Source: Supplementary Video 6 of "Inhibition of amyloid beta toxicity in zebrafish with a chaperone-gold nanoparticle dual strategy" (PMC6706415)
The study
The authors inject the Alzheimer's-related peptide amyloid beta 42 into the brains of zebrafish larvae and adults, and test what gold nanoparticles coated with the milk protein beta-casein, given into the circulation, do to its effects on behaviour and the brain.

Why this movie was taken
It is a demonstration of method, not an assay. It documents the cerebroventricular microinjection of amyloid beta (1 µL, 50 µM) in an adult zebrafish, about 10 months old, from an AB wild-type colony. The fish is anaesthetised in ice-chilled tricaine; the methods use a 1 µL Hamilton glass syringe and forceps to hold the fish. A single colour view under ordinary light shows the fish from above, with the head to the right. No fluorescent marker is described for this movie, and the first and last frames show no labels, clock or scale bar. Frame interval and real duration are not stated.

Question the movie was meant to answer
How is the injection into the adult brain carried out, where does the needle enter, and how does the fish look during the procedure?

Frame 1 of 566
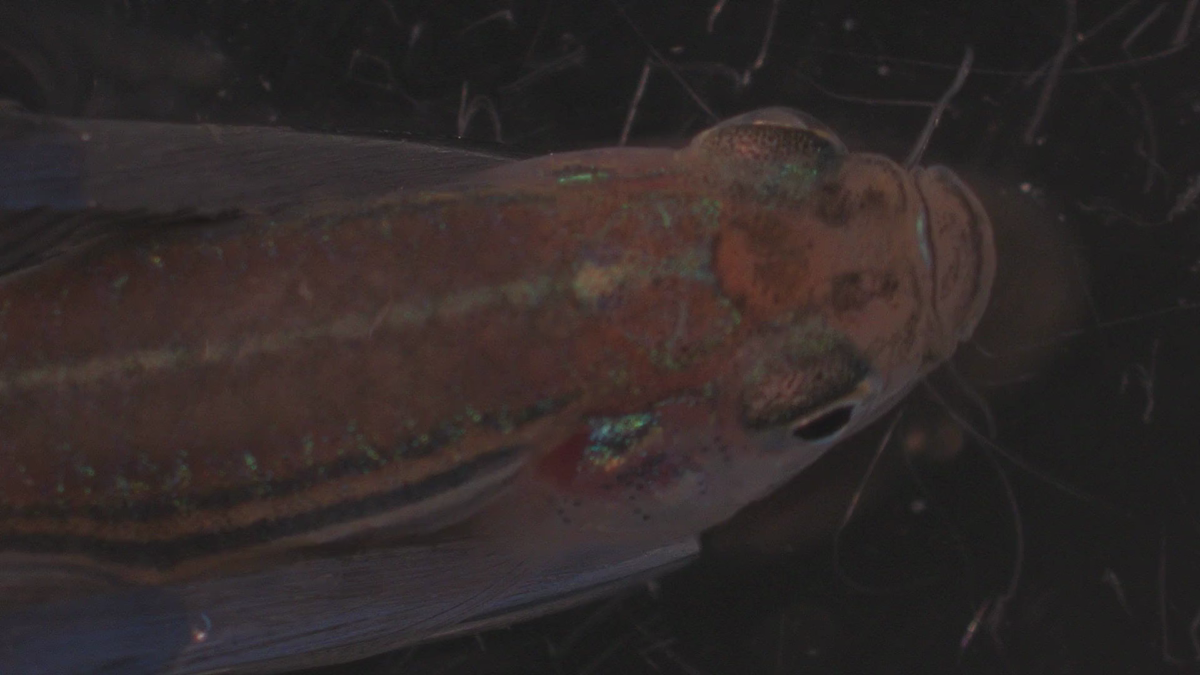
The adult zebrafish brain lies just beneath a thin skull roof, and its ventricles hold cerebrospinal fluid that bathes the tissue and is moved partly by beating cilia. Material placed there can spread well beyond the needle track, so the injection is meant to expose much of the brain to amyloid beta 42, a peptide that self-assembles into oligomers and fibrils toxic to neurons and synapses. The wider study then asks whether circulating casein-coated gold particles counter that harm; this movie can show only the delivery.

The fish is seen from above, already held: straight, square-ended bars with ridged inner faces lie along both flanks and are almost certainly the forceps arms. No needle and no obvious wound are in view, so this is probably the state before injection. The skull lies intact between and behind the eyes, where redder tissue probably reflects blood in vessels of the head showing through. Red tissue behind the head, beside the reflective iridophores of the gill cover, is probably blood-rich gill. Melanophores still mark the flank stripe and the snout around the nostrils. The trunk is nearly straight, consistent with tricaine, which blocks voltage-gated sodium channels, and with chilling, which slows nerve and muscle, although the forceps also hold it. A single frame cannot establish immobility, breathing or heartbeat.

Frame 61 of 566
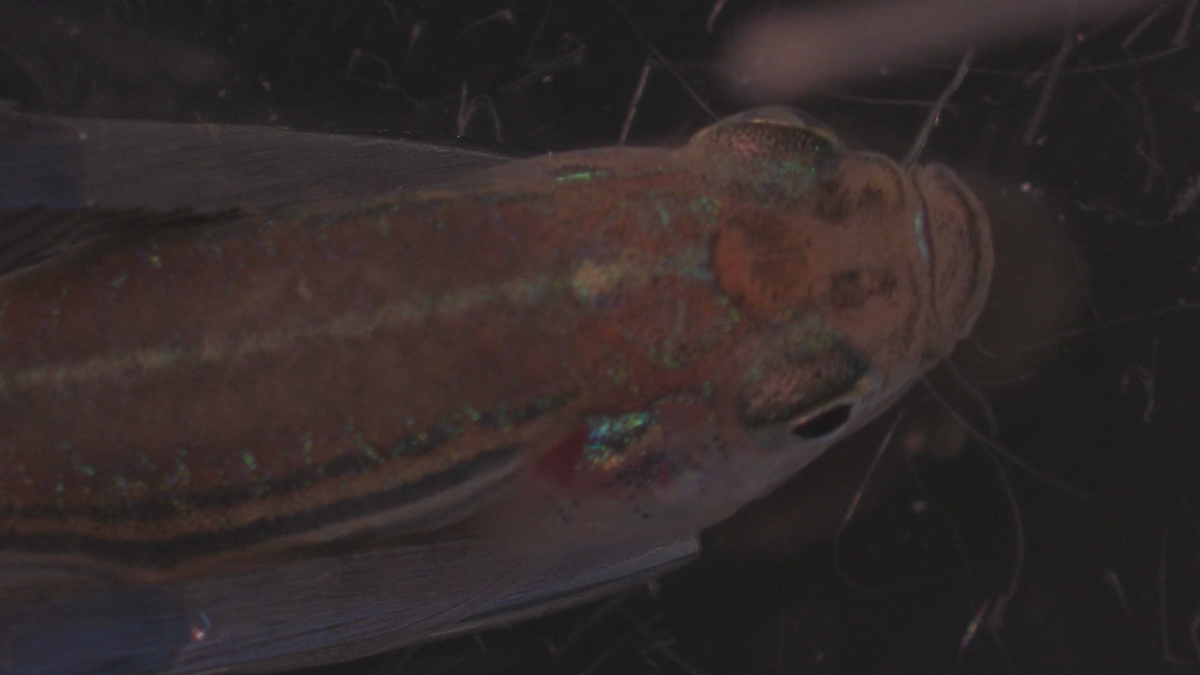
The anaesthetised fish makes no swimming movement but is clearly breathing. The near gill cover, the lips and the skin around the near eye rise and fall together about every 8 to 10 frames, giving seven beats in this interval, while the trunk and the dish stay still. The red crescent behind the gill-cover iridophores widens and narrows with each beat, as expected when the cover lifts to pump water over the gills. Tricaine and chilling have therefore stopped locomotion without silencing the hindbrain circuits that drive ventilation. In other work on adult zebrafish, gill-cover beats are counted as the respiratory rate under anaesthesia (PMC5963751). The real rate cannot be given without a frame interval.

By the end, a blurred, blunt shaft, probably the needle, has come in beside the eye on the far flank, above the plane of focus and apparently not touching the fish. In awake zebrafish, a fast looming object can drive an escape through the retina, optic tectum and hindbrain Mauthner cells. No such turn appears here, which fits anaesthesia but does not test its depth, since the approach speed is unknown and forceps hold the trunk. The skull roof remains unbroken, so amyloid beta delivery has not begun.

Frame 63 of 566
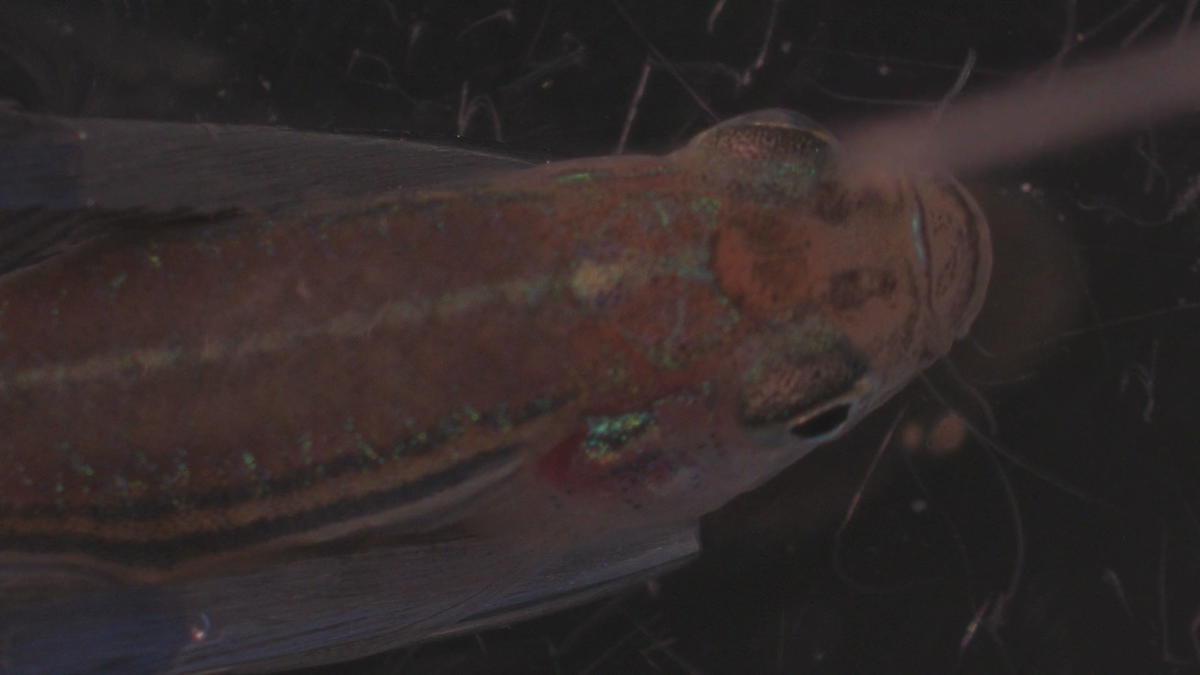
The fish still gives no locomotor response as the instrument comes over its head. The out-of-focus shaft moves from beside the far eye to overlie the snout near that eye and nostril, while the trunk, eyes and head hold their places. The shaft's long, narrow outline suggests the needle, since the forceps already hold the flanks. Because it lies above the focused skin, without a visible dent or any head shift, touch is unproven, and the lack of reaction says nothing yet about the response to pain or pressure.

The lips and gill-cover margins shift slightly in these two frames. This is part of a breathing beat in the running rhythm of about nine frames, which keeps its timing as the shaft passes, so hindbrain respiratory circuits continue to work under tricaine. The skull roof between and behind the eyes remains uncovered and unbroken, so amyloid beta has not visibly entered the brain.

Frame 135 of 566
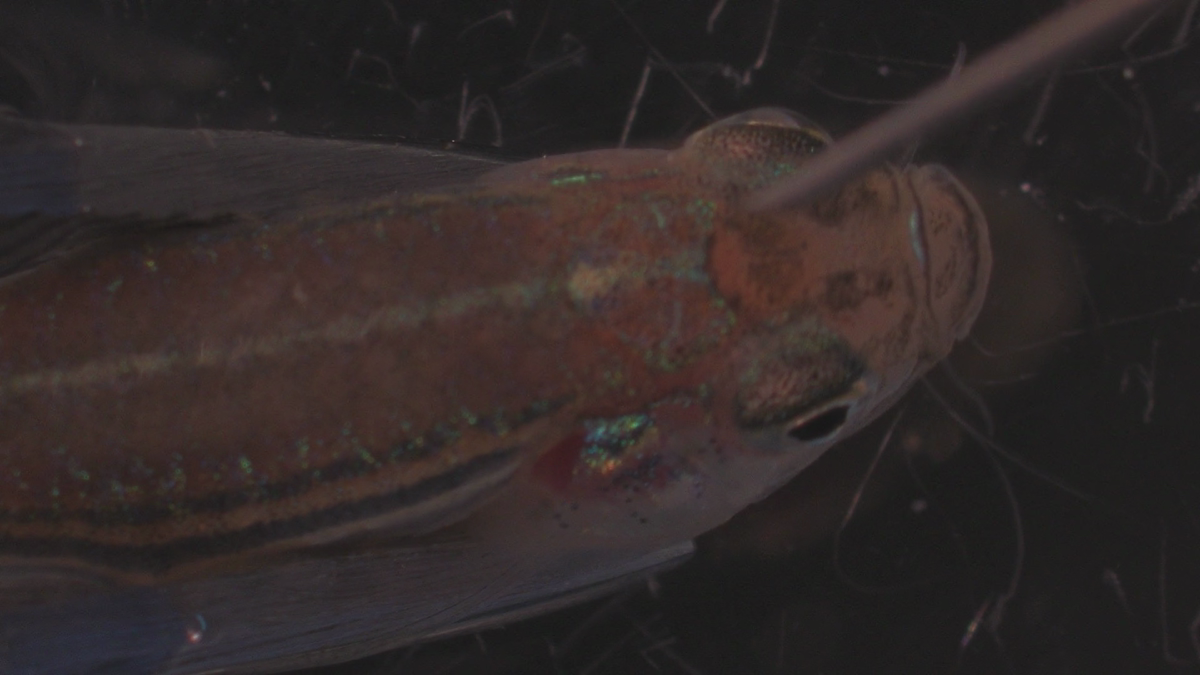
The anaesthetised fish keeps breathing steadily while the operator lines up on the brain. The gill cover and lips beat about every 8 to 9 frames throughout, with the red gill crescent opening behind the iridophores each time, and neither the rate nor the size changes as the needle comes and goes. Ventilation is therefore not visibly disturbed by the approach.

The first approach is withdrawn. Near frame 81, with no needle in view, the fish slips slightly tailward in one small step, and both forceps arms move with it against the unmoving dish. The operator's grip probably drove this, not the fish.

The needle then returns over the far eye, draws back slightly, and ends with its tip over the skull beside that eye, at the edge of the redder patch between the eyes. The forebrain and the front of the optic tectum probably lie beneath. The straight, slender shaft is nearer focus, so it has probably been lowered, but without a dent, hole or bleeding, contact with the bone is unproven. Amyloid beta has not visibly entered the brain.

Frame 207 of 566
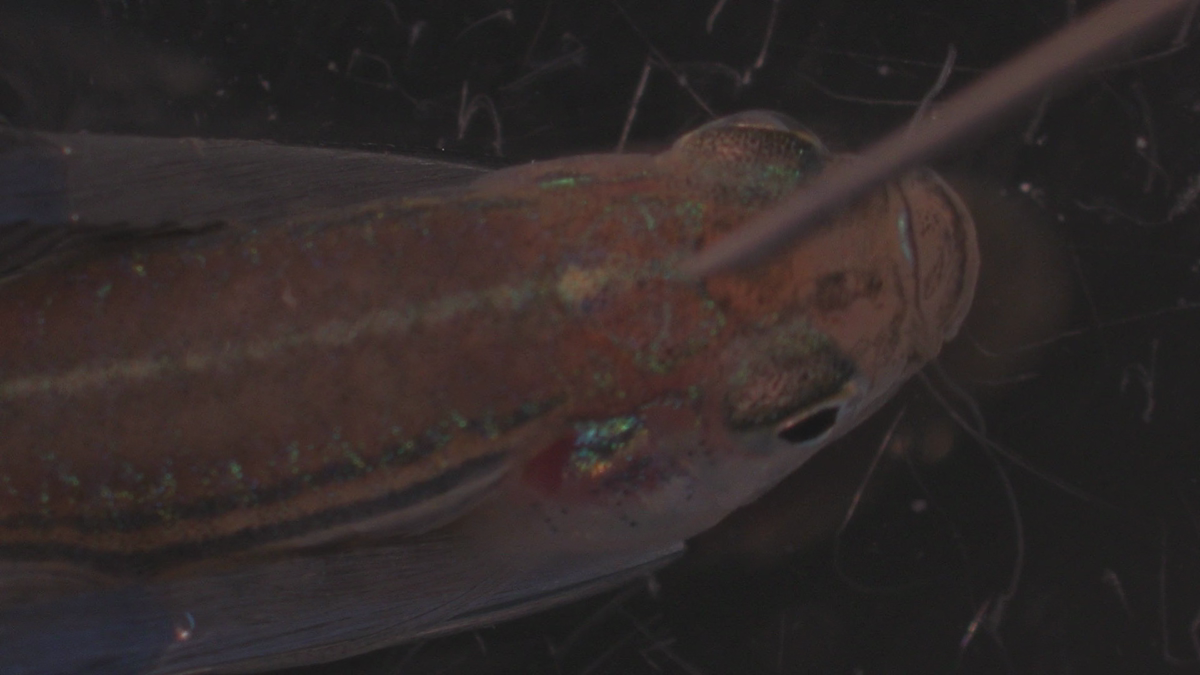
The fish stays limp as the needle reaches the brain site, but its breathing rhythm changes near the end. The tip crosses from beside the far eye to the midline, just behind the redder patch between the eyes, and then stays near there, slightly out of focus. The front of the optic tectum and its border with the forebrain probably lie beneath, a sensible route to the ventricle because cerebrospinal fluid there runs close under the roof.

Gill-cover and lip beats come about every 7 to 9 frames until about frame 199, then abruptly every 4 to 5 frames, with little change in size. A sudden rise in breathing rate, perhaps a brainstem response to stimulation or low oxygen, could do this, but so could a change in playback speed, and the frames give no clock to separate them.

Early in this interval, around frames 147 to 151, the whole fish slides slightly tailward against the unmoving dish. Both forceps arms move with it, and the needle tip is then still blurred over the side of the head. The grip is the likely cause, so this slide is not evidence that the needle is pressing on the skull.

No blood or visible breach marks the skull, and the shaft hides the site, so contact, entry and amyloid beta delivery remain unproven.

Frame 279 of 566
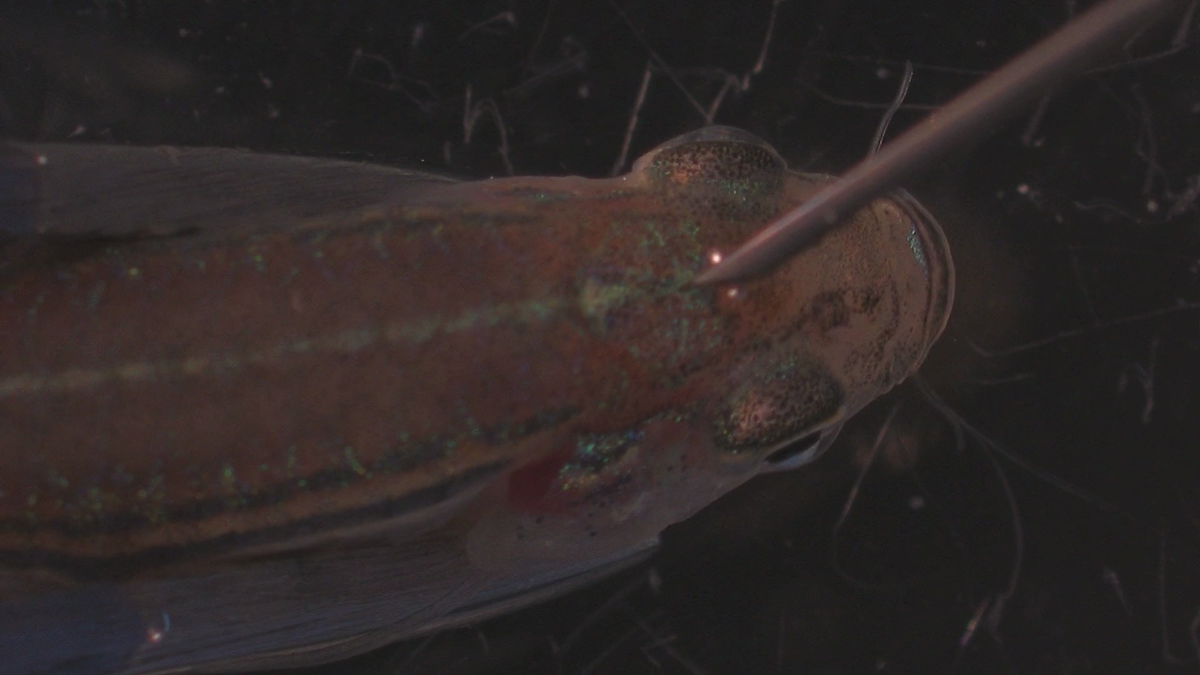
The fish's breathing beat stops as the needle comes down on its head. Gill cover and lips beat about every 4 to 5 frames until frame 247, then about every 7, and the last clear beat comes near frame 266. For most of this time the tip hovers slightly out of focus, and a small tailward slide near frame 213 again carries both forceps arms along, so it was the grip.

From about frame 263 a reflection sweeps over the head to the needle, and two highlights settle on either side of the tip, as expected when the needle dimples a fluid surface. The back of the head moves snoutward while the lips draw back, so the head is being tipped snout-down, with no C-bend or tail beat. The tip, now sharp, stays at the midline just behind the redder patch, the same site as before, probably over the forebrain–tectum border.

Pressure from needle or forceps on the head and gill covers could block the beat mechanically. A reflex pause, or suppression of the hindbrain rhythm, is also possible. The tilt partly hides the gill, but the lips also lose their rhythm, so the loss is unlikely to be only a change of view. No blood, hole or backflow is visible, so neither skull penetration nor amyloid beta release is established.

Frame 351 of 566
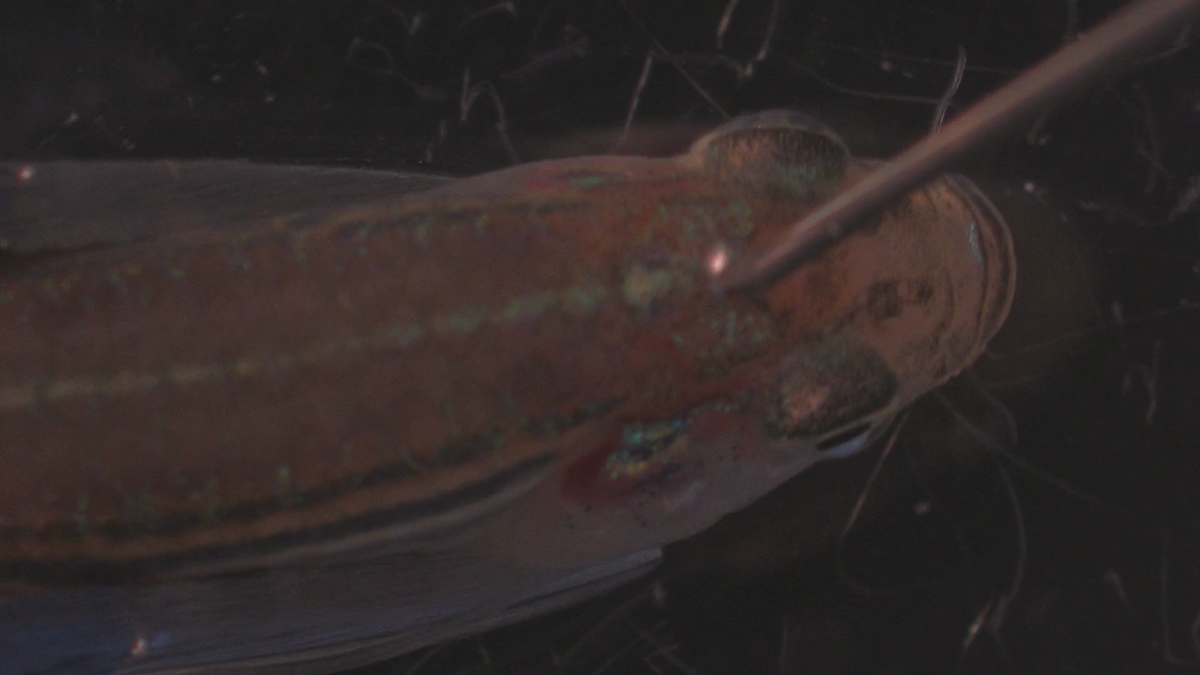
The head is first pressed beneath the fluid and then comes back up, with the needle at the midline throughout. Until about frame 335 the snout tips further down: the visible length from the back of the head to the lips shrinks to about four-fifths of its starting value, and the skin and its melanophores become sharp as the head sinks toward the plane of the dish. The fluid line climbs the shaft, with a highlight on each side, and the end of the needle beyond it is seen through the fluid as a dark bevelled taper lying over the skin. That taper is therefore not a sign that the tip has passed into bone or brain.

From about frame 338 the movement reverses. The head rises, softens in focus and slides snoutward, the fluid line retreats to the needle end, and the two highlights merge into one. The tip finishes farther back on the head than at the start, behind the redder patch and probably over the front of the optic tectum. There is no C-bend or tail beat, so a push and its relief fit better than swimming.

The lips and gill cover show no regular breathing beat in this interval, whether or not the head is submerged. No blood or backflow is evident, and the solution has no visible marker, so penetration and amyloid beta release cannot be confirmed.

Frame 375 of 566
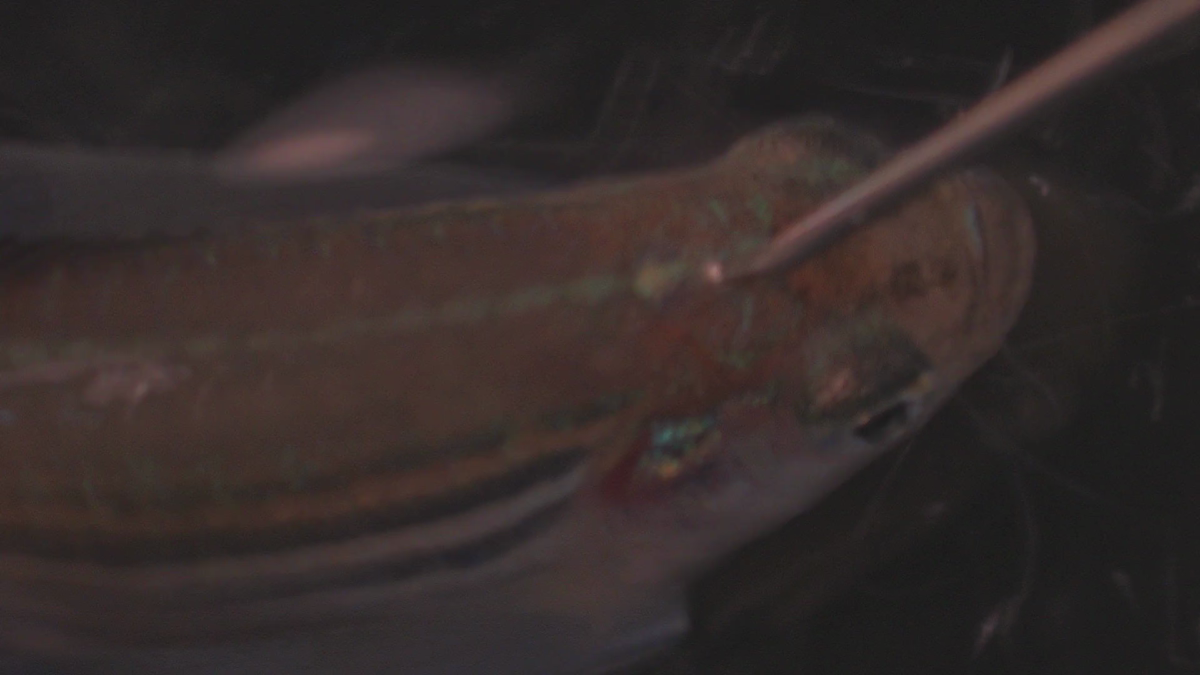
The fish is drifted forward and then jolted and rolled about its long axis, probably as the operator shifts the forceps while the needle stays on the head. Until about frame 371 head and trunk slide slowly snoutward and more of the near flank comes into view. At frames 374 to 375 the whole fish and the far forceps arm blur together and the head jumps tailward. A pale, blurred object flashes beside the far trunk in the same moment, perhaps the moving forceps or a finger. The pale and dark stripes of the near flank are then exposed and the far flank's pigment stripe is turning out of sight. Trunk and head turn together without a C-bend or tail beat, so handling fits better than swimming, though a weak reflex is not excluded.

The needle remains near the midline over the probable optic tectum through the jolt. Its end, a distinct bright point before the jolt, is afterwards a dim taper with one highlight just behind it, about a fifth of the way from the pale midline spot at the back of the head to the near nostril. This may be when the tip became pressed into or lodged in the thin roof, but a film of fluid around it could look alike. No bleeding or backflow is evident, no breathing rhythm can be read, and amyloid beta release remains unconfirmed.

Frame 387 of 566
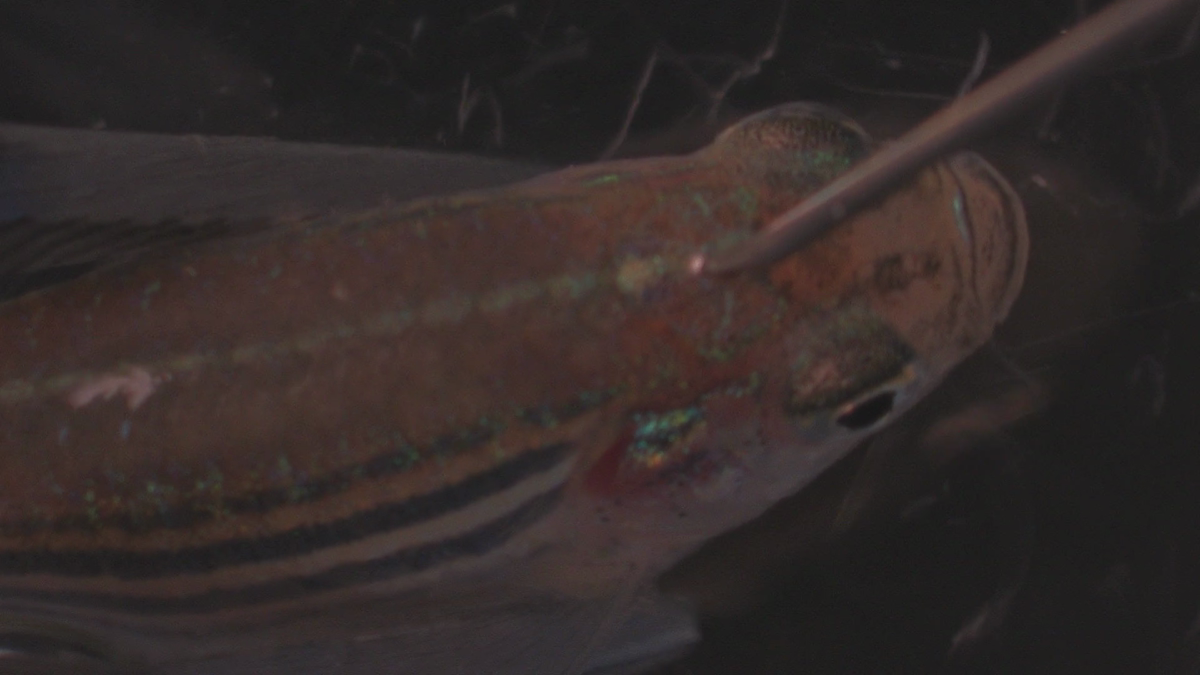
The fish stays limp in the forceps while the needle keeps its place over the brain. The pale object beside the far trunk is gone within a couple of frames, and the trunk resettles as the jolt dies away; there is no C-bend or tail beat. The roll persists, with the near flank's stripes still exposed. The forceps arms lie against both flanks, so the lack of righting says little about whether tricaine and cold have suppressed vestibular reflexes.

Head and needle then drift together by a small amount, tailward and toward the far side. The tip remains on the midline over the probable optic tectum, its dark taper ending beside the same highlight. This modestly supports firm contact or lodging in the thin roof, but not depth. No fresh blood or backflow appears there, and the unmarked amyloid beta cannot be followed. The gill still shows red behind the iridophores, but the strong beat seen before the needle came down has not returned.

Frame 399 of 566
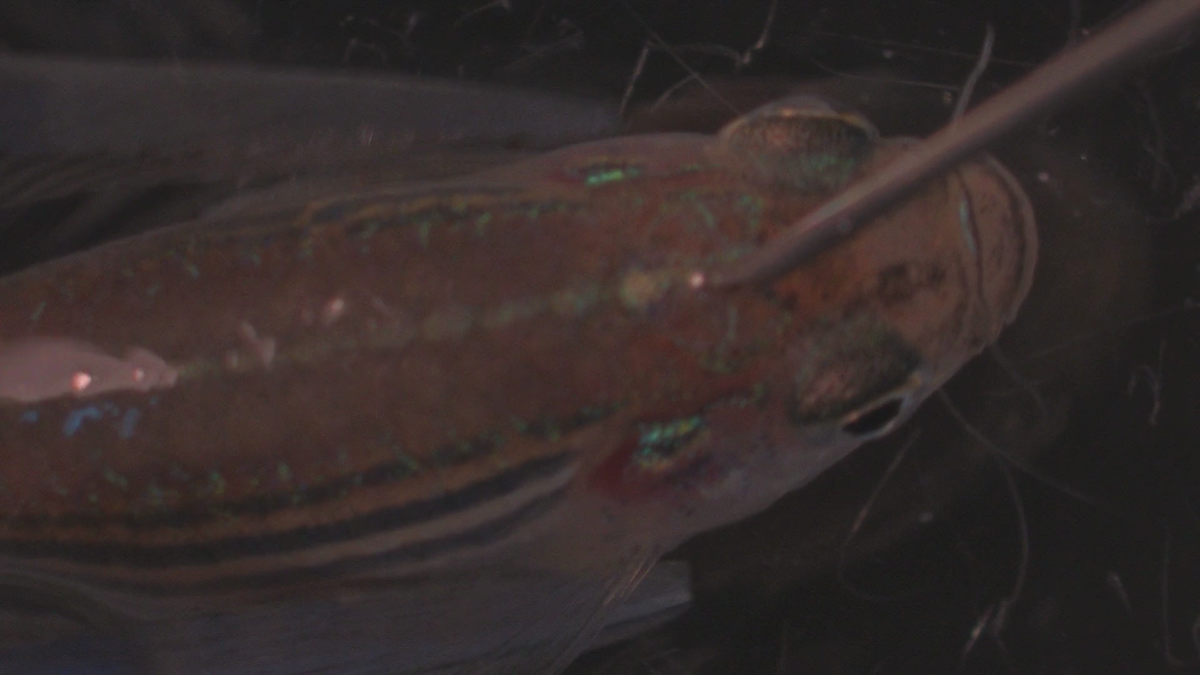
The fish rolls back toward an upright posture as the operator opens the forceps, while the needle stays on its head. From about frame 395 the far forceps arm moves away from the far flank. The turn is slow at first and clearest near the end: the far flank's stripe and the iridophore patch of the far gill cover come into view, and the near flank's stripes and pupil are seen more edge-on. Head and trunk turn together without a C-bend or fin beat, so a body freed on one side and resettling, or turned by the other arm, fits better than a vestibular righting reflex.

The tip keeps its place on the midline over the probable optic tectum, moving slightly with the skin and the adjoining highlight. That adds modest support for a lodged or firmly pressed needle, but the depth is still hidden. No fresh blood or backflow appears, so amyloid beta release remains unconfirmed.

